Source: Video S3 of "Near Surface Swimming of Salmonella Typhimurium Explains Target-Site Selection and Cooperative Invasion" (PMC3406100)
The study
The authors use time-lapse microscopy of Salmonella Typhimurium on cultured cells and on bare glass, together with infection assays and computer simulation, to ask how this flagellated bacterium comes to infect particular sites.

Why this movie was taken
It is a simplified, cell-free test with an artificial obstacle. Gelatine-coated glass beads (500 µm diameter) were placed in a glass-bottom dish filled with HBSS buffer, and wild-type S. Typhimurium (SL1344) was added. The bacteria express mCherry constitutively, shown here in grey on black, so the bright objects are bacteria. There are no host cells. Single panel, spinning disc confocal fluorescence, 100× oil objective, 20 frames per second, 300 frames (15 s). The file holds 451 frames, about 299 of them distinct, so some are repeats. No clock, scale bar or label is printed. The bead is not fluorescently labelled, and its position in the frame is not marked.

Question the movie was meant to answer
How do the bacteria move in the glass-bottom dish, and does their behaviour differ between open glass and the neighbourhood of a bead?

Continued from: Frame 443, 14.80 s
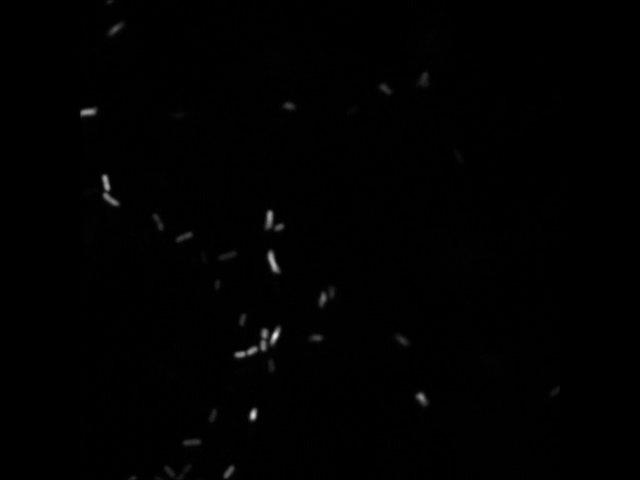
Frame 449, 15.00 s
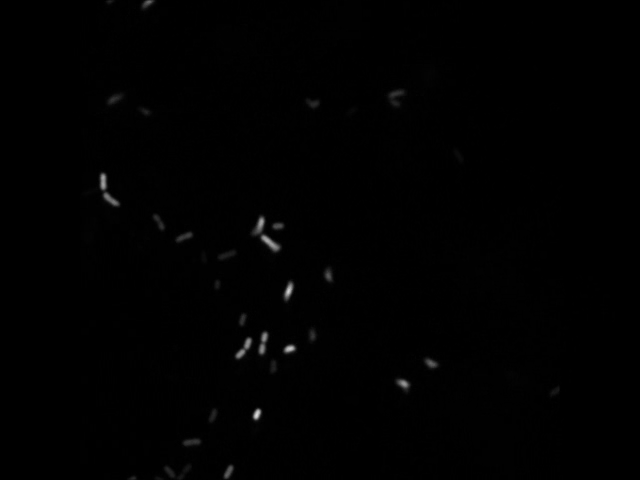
The midway cluster again releases a motile cell while keeping the two dividing ones. The redirected rod swims on outside the arc at a steady 11 or so body lengths per second, so contact left its propulsion intact. As it goes, one half of the lower dividing cell swings inward while its far end stays put, consistent with a cell held at one end; the upper one barely moves. A replacement approaches from the open side, sharpening and slowing by about a third.

Outside the arc, the swimmer beside the short cell rocks and advances little. A long rod catches up at its end, and both swing apart in angle, probably through contact. The oppositely directed swimmers separate, so their slowing was only a pause.

The movie ends with deep arc cells still and the empty region unentered. This fits bead obstruction slowing, steering and temporarily collecting motile bacteria without host receptors, although the bead is unseen and adhesion may hold some cells.

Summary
Salmonella swim on rotating flagella and stay near glass, where a second surface can block part of their thrust. Throughout the movie, many bacteria lie along an arc bordering an empty region, probably the narrowing wedge beneath the unseen bead, while others cross open glass at about eight body lengths per second, rarely nearer fifteen. Swimmers turn or slow at the arc, most clearly between 2.6 and 3.25 s and between 7.3 and 9.2 s, when one deflects and follows the boundary past held neighbours at about half speed. Many stops are temporary: a small cluster on the lower flank forms by 5.06 s and is breaking up by 5.59 s. One of its escapees stops again lower down by about 5.8 s and then stays for the remaining 9 s, so a motile cell can become held for long. A midway cluster gathers by 11.08 s. It keeps two dividing cells from about 12.4 s to the end while other members come and go. Released cells swim off at speed, so their motors still work. Some deeper cells barely move for 15 s, consistent with jamming or adhesion. No bacterium appears inside the empty region at any time, although swimmers cross over 40% of the open glass.

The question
Partly answered. Behaviour clearly differs between places. Within about a body length outside the arc's edge, some 80% of sightings are of nearly stationary cells, against about 20% far out on open glass. Among moving cells, median speed falls from about eight body lengths per second in the open to about four within that band. Swimmers in open glass run nearly straight with no consistent turning sense, so near-surface curvature alone is a poor explanation for the deflections. Without host cells, this supports physical obstruction as sufficient to steer and temporarily collect swimmers; E. coli likewise slow, stop or scatter at small obstacles on a surface (PMC6739365). The arc's radius, about eight body lengths, roughly fits the 20 µm expected for a 500 µm sphere, though cell length is a crude ruler. The link to the bead remains inferred because it is unmarked. Stationary cells in open glass suggest that adhesion contributes, and there is no bead-free or non-motile control.

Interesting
1. Held cells may seed further stopping. Newcomers halt against held bacteria at 11.08 and 14.60 s, and swimmers linger beside an isolated stationary cell at 15.00 s, although others passed that cell freely around 14 s. Moderate confidence that contact hinders them; low that it sustains clusters. Test: add immobilised dead cells without beads and measure stopping times.

2. The two deeply constricted cells outlast several neighbours in the midway cluster and bend at the constriction. In other work, such Salmonella doublets swim straighter than single cells and adhere better to host cells (PMC9325389), so division stage might affect retention here too. Low confidence, with two cells: another long constricted cell swam free before 9.17 s, and an ordinary rod stayed 9 s. Test: compare residence times across lengths and division stages.

3. Long-held arc cells fade steadily to about a third of their starting brightness, and an isolated stationary cell in open glass fades to about 40%, while swimmers keep the same median brightness throughout. Bleaching therefore marks how long a cell has stayed in the illuminated field, separating residents from newcomers. Confident, since focus drift should dim swimmers too. Test: calibrate with immobilised mCherry bacteria, varying illumination and recording focal stacks.

